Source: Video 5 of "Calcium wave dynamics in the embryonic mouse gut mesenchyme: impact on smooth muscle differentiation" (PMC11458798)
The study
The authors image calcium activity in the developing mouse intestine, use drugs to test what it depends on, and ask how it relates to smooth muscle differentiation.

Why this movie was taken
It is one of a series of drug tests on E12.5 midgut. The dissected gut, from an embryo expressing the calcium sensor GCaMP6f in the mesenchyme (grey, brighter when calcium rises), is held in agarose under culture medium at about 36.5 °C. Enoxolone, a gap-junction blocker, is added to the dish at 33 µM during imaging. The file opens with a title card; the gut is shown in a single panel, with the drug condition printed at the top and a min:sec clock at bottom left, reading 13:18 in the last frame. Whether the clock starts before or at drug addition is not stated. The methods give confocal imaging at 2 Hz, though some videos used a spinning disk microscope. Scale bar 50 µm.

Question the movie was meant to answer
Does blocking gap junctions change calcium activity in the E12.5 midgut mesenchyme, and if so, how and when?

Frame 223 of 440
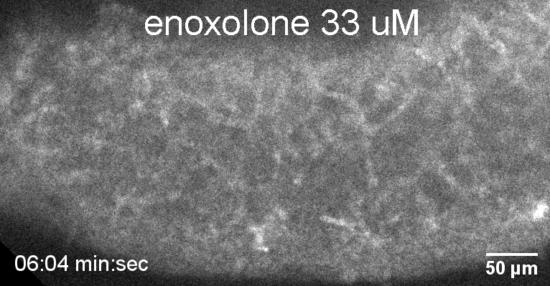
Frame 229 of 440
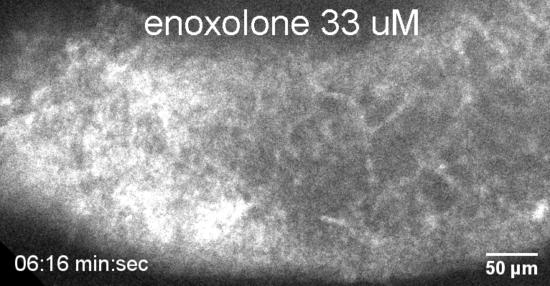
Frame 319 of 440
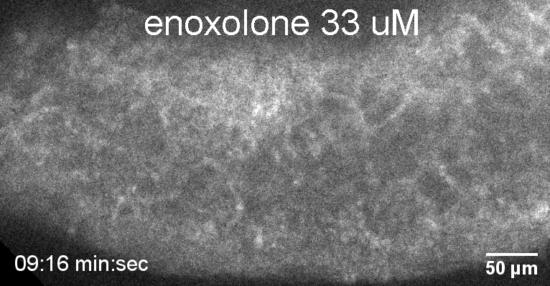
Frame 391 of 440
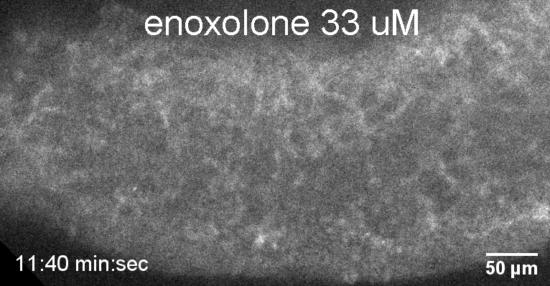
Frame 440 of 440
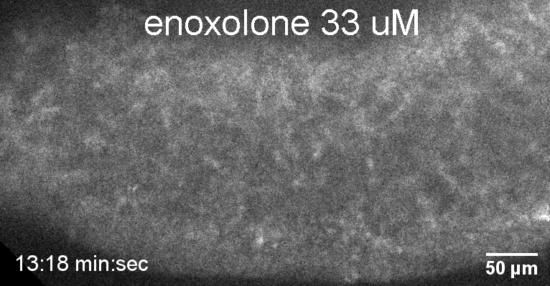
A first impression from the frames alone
Waves lose their single direction and start from competing foci, including reverse travel. Seen: all broad control waves and early drug waves enter from one end. At about 07:44-07:50 a patch near the far lower margin fires before the main front arrives. After about 09:36 rises begin mid-wall or at the far end, and from 10:52 to 11:20 one travels back toward the usual entry side. Inference: a leading zone may normally entrain latent foci, and weaker relay unmasks them. This is a signature of partial uncoupling that simple loss of excitability would not obviously give, though depleted leading cells could also hand over the lead.

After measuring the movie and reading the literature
Gut calcium waves break up before drug silence
In one embryonic mouse gut going silent under a gap-junction blocker, the last weak calcium waves no longer cross the tube as one band but become slow, uneven fronts starting in several places, although a second source at the far end was already firing before the drug.

At E12.5 the first muscle of the mouse midgut carries calcium waves. The finding says that enoxolone, a gap-junction blocker, turns one-way waves into waves from competing sites.

Two limits come first. No other enoxolone movie exists here, so all drug statements rest on one gut. And the far-end source is not new: the same lower-right corner fires three times before the drug, at frames 100, 151 and 188, as strongly as later. At 149-152 it is lit ahead of the left wave, as at 272-278, though over a smaller area.

The late disorder itself is real. Both measurable control waves and the early drug waves sweep from the left. In drug, lower-right activity at 289-306 runs right to left (rho -0.77). At 366-380 a weak front moves leftward, though mostly across the gut. One mid-wall site then rises before that front could reach it in the imaged plane. The reader missed the clearest change. Cells across the tube fire within 1.6 and 3.0 s of each other in the two control waves. In 3 of the last 5 fronts the spread is 10-17 s, depending on the time window; in the other 2 it is 5.0 and 7.7 s, no more than in mid-drug waves. Dimming earlier waves to late brightness and adding noise does not reproduce the three.

Direction change alone is ordinary. In the ML-7 movie's untreated gut, one wave goes left to right and two go right to left. The other controls are too fast to judge. The paper states that waves start at random points and spread both ways. With two measurable control waves here, a change of direction cannot be credited to the drug.

What remains is fading (83 to 5 units at the left edge), uneven slowing and partial loss of synchrony. Weak coupling would do this. But ML-7, which does not target gap junctions, gives spreads of 8.0 and 10.8 s, so the pattern does not single out uncoupling. Dim events in nifedipine stay synchronous in 5 of 7 cases, which speaks weakly against simple dimming. Right-edge events may enter from outside the field, and a circulating wave is not supported.

Fig. 4 plots only intensity and frequency for enoxolone. The nearest paper opened reports that carbenoxolone makes adult gut waves change direction often; lymphatics lacking connexin45 behave alike. This is a new example of a known kind, seen once. Mechanism is untested.

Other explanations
1) Normal switching of direction and start site, without the drug (about 40% for the direction change alone). For: 3 control far-end firings here; direction flips in the ML-7 movie's control, 1 against 2; the paper says waves start at random points and run both ways. Against: does not explain the synchrony loss in 3 of 5 late fronts.
2) Loss of excitability or another drug action (about 40%). For: falling amplitude; ML-7 gives a like pattern (paper text); an abstract reports that 18beta-glycyrrhetinic acid inhibits IP3-mediated calcium signalling and depolarises mitochondria (abstract only). Against: under nifedipine 5 of 7 dim events stay synchronous (0.2-0.6 s) and 2 of 7 spread to 1.8 and 3.6 s. This comparison is weak: these may be motion or residual events in another gut.
3) Entry from outside the field or the unseen side (about 50% for right-edge events, about 20% for the x-240 event). For: right-edge starts at 293, 346, 366. Against: the mid-wall rise at 378.
4) A circulating front (about 10%). For: curved sequences at 318-335 and 344-380. Against: the new site fires before the gap between fills, and the sequence joins into one component only at low thresholds.
5) Drift, dimming, noise or wide analysis windows (under 5% for the three least synchronous fronts; not excluded for the front with 5.0 s spread). Windows inflated one value, 16.2 to 9.9 s.

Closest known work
Nearest: PMC4740389 (opened). In adult mouse intestine, lower gap-junction conductance (model) and carbenoxolone (earlier experiments, summarised there) give more frequency plateaus and frequent changes of apparent wave direction. Left as new: embryonic muscle before pacemaker cells dominate, calcium rather than contraction, and loss of synchrony across the tube; from one gut. The original experiment, PMC4329477, could not be opened.
PMC11458798 (source, opened): same movie; random starts, both directions, ML-7 disorder; not stated for enoxolone.
PMC7600536 (opened): lymphatics lacking smooth muscle Cx45 have several alternating start sites; controls one, at times a second. Same principle, other organ.
PMC5894946 (opened): CLMP loss lowers Cx43/45 and gives uncoordinated calcium events in gut muscle; postnatal and genetic.
PMC5319669 (opened): chick embryo gut normally has waves both ways and, at E9, many start sites.
PMC12373395 (opened): chick gut organoids with gap-junction inhibitors; no start-site map in passages read.

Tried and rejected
Drug-unmasked far focus: rejected, 3 control firings. Circulating front: not supported. Pattern specific to uncoupling: not supported, ML-7 gives 8.0 and 10.8 s spreads. Dimming and noise as cause: tested and rejected for 3 of 5 late fronts. Steady slowing: rejected, wave 309 runs at 23 um/s. My earlier statement that BayK controls flip direction is withdrawn: those differences are below one frame. Fits to small patches (n=11-30 tiles) were not relied on.

